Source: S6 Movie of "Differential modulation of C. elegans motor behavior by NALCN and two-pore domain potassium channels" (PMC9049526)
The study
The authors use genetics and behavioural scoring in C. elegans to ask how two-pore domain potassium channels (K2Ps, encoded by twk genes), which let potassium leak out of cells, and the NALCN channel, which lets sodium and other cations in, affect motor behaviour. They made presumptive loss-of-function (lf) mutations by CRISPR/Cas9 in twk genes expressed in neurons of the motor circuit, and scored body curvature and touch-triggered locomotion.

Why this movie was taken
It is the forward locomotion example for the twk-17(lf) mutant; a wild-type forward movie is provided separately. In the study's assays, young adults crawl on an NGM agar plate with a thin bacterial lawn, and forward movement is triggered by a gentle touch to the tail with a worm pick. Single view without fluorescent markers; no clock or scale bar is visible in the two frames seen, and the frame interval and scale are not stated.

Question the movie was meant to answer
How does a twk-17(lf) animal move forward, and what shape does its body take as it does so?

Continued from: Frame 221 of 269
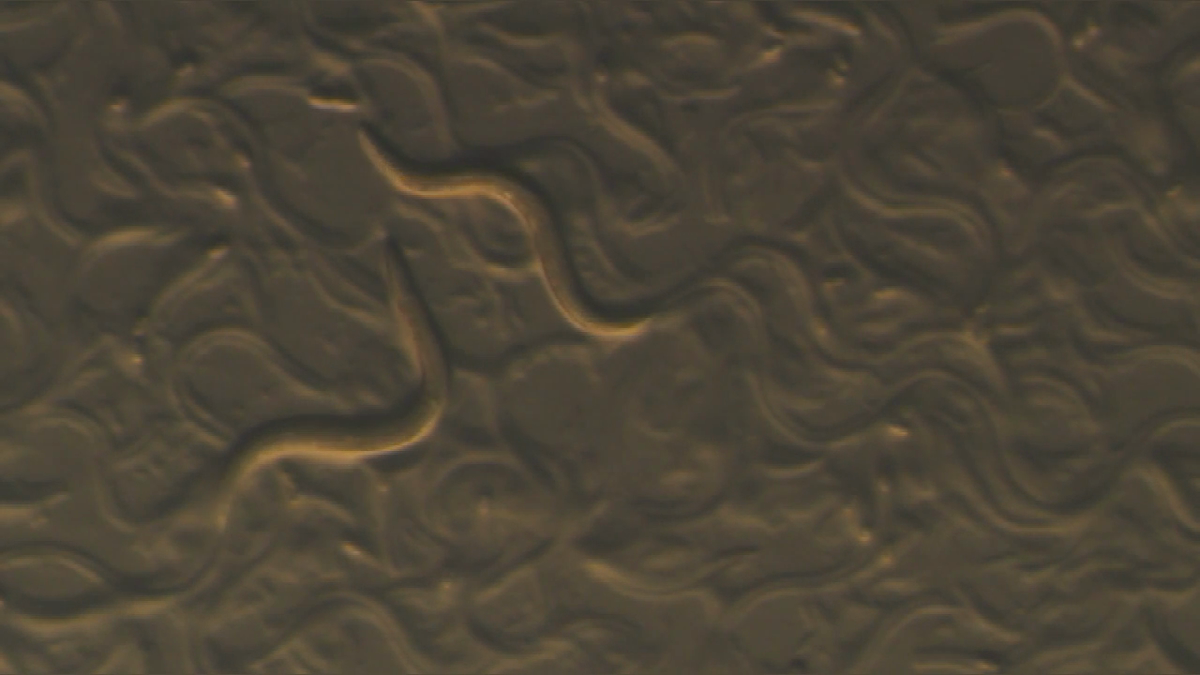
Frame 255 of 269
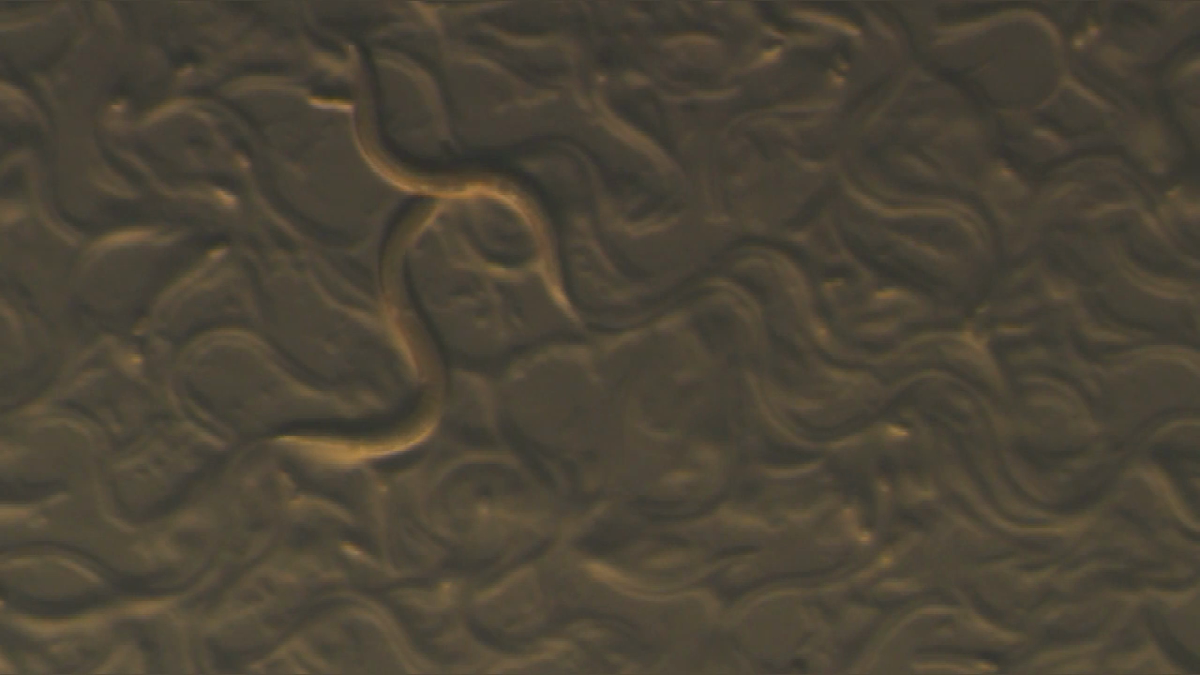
The mutant carries its new half-wave back from the head, closing the head angle into a rounded anterior arc as the nose swings across and pushes ahead. Inner-side muscles probably stay contracted there while B-type neurons recruit the segments behind. Both the new arc and the bend behind it keep their places on the agar, and the tail is drawn out of the last rear bend. The animal advances about one-fifth of its length, about a third more slowly in the last part. Near the end the nose tip leans slightly the other way, a possible but unconfirmed next reversal.

The second worm's head meets the mutant about a quarter of a body length behind its nose, roughly a third of the way through the interval. It slips under or over it, and its tip just shows on the far side at the end, by which time the mutant's forward slide has brought the crossing close to mid-body. From other work, the anterior gentle-touch neurons ALM and AVM drive backing (PMC10617738), whereas posterior touch favours forward movement. Contact begins in the anterior half, yet the mutant does not back up. Its slowing follows contact while the second worm keeps advancing, so touch or drag could contribute, but ordinary variation in pace fits too. Its wave persists without TWK-17 despite the collision.

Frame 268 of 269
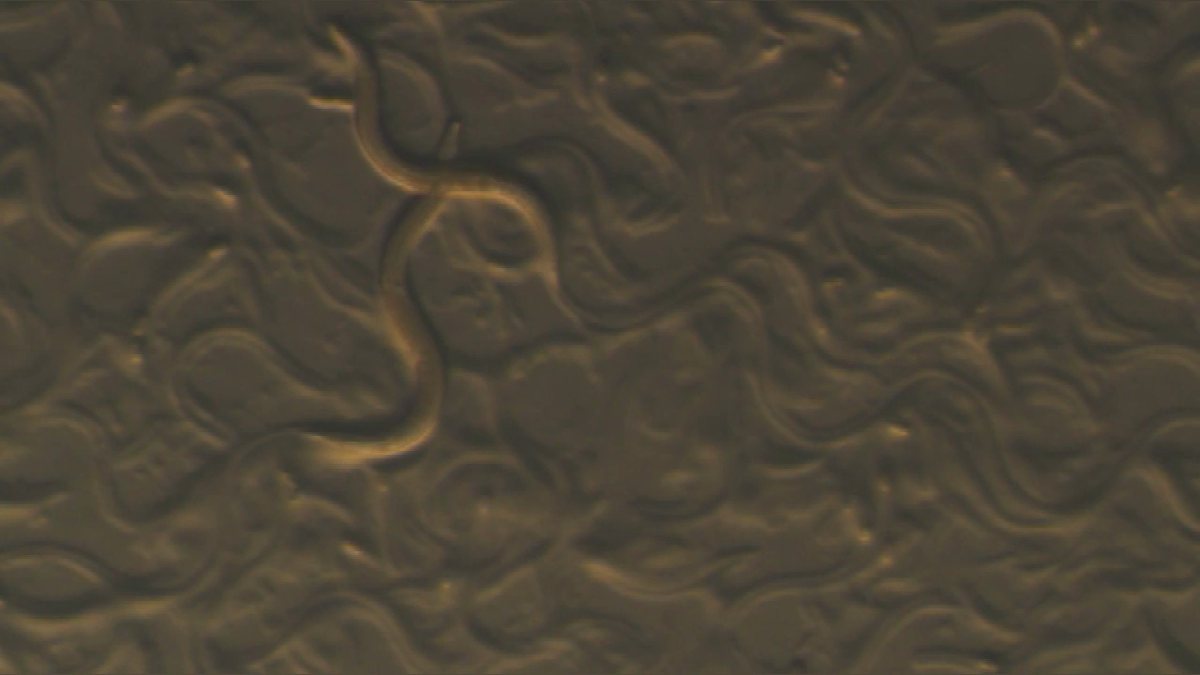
The mutant begins one more half-wave. The nose first straightens again, so its lean in the last note was only a brief flick, then tips clearly to the side opposite the anterior arc. Head motor neurons have probably switched the favoured muscle side again. The anterior arc and the opposite bend behind it stay in place on the agar while the tail is drawn up its groove. The advance is short, roughly one-twentieth of a body length, so propagation continues without TWK-17. The last few images repeat and show nothing further.

The second worm's head emerges farther beyond the mutant's mid-body while its own tail is pulled forward. The mutant's edge dims where the two cross, so which animal lies on top cannot be told. The mutant is still sliding forward in the last new image, so any drive from ALM or AVM was not enough to override forward crawling in that time.

Over the movie, this mutant makes alternating, often deep bends that travel rearward with little slip. A complete bend turns the body through about 90–120°, close to the 75–110° of the wild-type movie. Raised motor excitability remains possible, but this animal shows no clear excess of bending.

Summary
Forward crawling in *C. elegans* is a chain: head motor neurons start a dorsal or ventral bend, B-type neurons probably pass it rearward, D-type neurons relax the opposite muscle, and the grooved lawn turns bends into thrust. Touch neurons and AVB set the forward direction. This outline comes from other work; the movie shows only its output. The *twk-17(lf)* animal starts as a smooth S (frame 1) and crawls forward as soon as the images begin to change. It repeatedly reverses its head bend, near frames 55, 105, 158, 197 and 260. Head switches come roughly every 50 frames, so a full cycle takes about 100; real time is unknown. Each bend stays nearly fixed on the agar while the body slides through it at a fairly even rate, about 0.7% of body length per frame. Net head displacement is about one and a half body lengths. About two images in five are repeats, as are the first half-dozen and last five, so brief halts shared by both worms are not behaviour. A second worm meets the mutant about a quarter-length behind its nose near frame 233, and crosses near mid-body by 255–264, without the mutant reversing.

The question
Largely answered for one animal. The mutant moves forward by continuous, alternating bends that travel from head to tail with little slip (frames 35–264). Its body holds about one to one and a half smooth waves, often deep on both sides (frames 92, 144, 163, 199), without coiling or kinking. TWK-17 therefore appears unnecessary for initiating, alternating or propagating bends. Depth does not stand out from wild type: six complete bends turned this body by 76–118° (mean about 100°), against 77–111° (mean about 91°) in the wild-type forward movie, and mean curvature scaled to body length was nearly equal. These are hand-traced tracks of one animal per genotype, so a small difference could be missed. Greater motor excitability from lost potassium leak is possible but not shown. The movie also cannot show the tail touch, the true speed or which neurons are responsible.

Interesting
1. The mutant's fresh track runs beside an older sinuous groove with similar spacing (frames 163–199). Old furrows may guide crawling or shape bends, which would confound curvature scoring. Confidence is low; coincidence or a shared gait is plausible. Test by scoring animals on fresh and pre-tracked lawns.

2. The mutant continues forward after contact that begins in its anterior half and drifts toward mid-body as it slides (frames 233–264). In other work, ALM and AVM activation evokes reversals during forward movement, and turning neurons suppress them during turns (PMC10617738). Here the stimulus may have been too weak, or forward drive may have resisted backing. The absence of reversal is clear for the short time shown; the cause is not. Test with calibrated touches along the body in wild type and mutant, with ALM, AVM and PLM imaging.

3. The wild-type worm covers about 1.6–2.2% of its length per frame and switches head bends about every 20 frames, so this mutant advances and cycles less than half as fast per frame. Both movies share the same pattern of repeated images, which suggests the same playback rate but does not prove it. Losing TWK-17 might slow the rhythm, but confidence is low: one animal each, and touch strength may differ. Test with timestamped recordings of many touched animals of both genotypes.

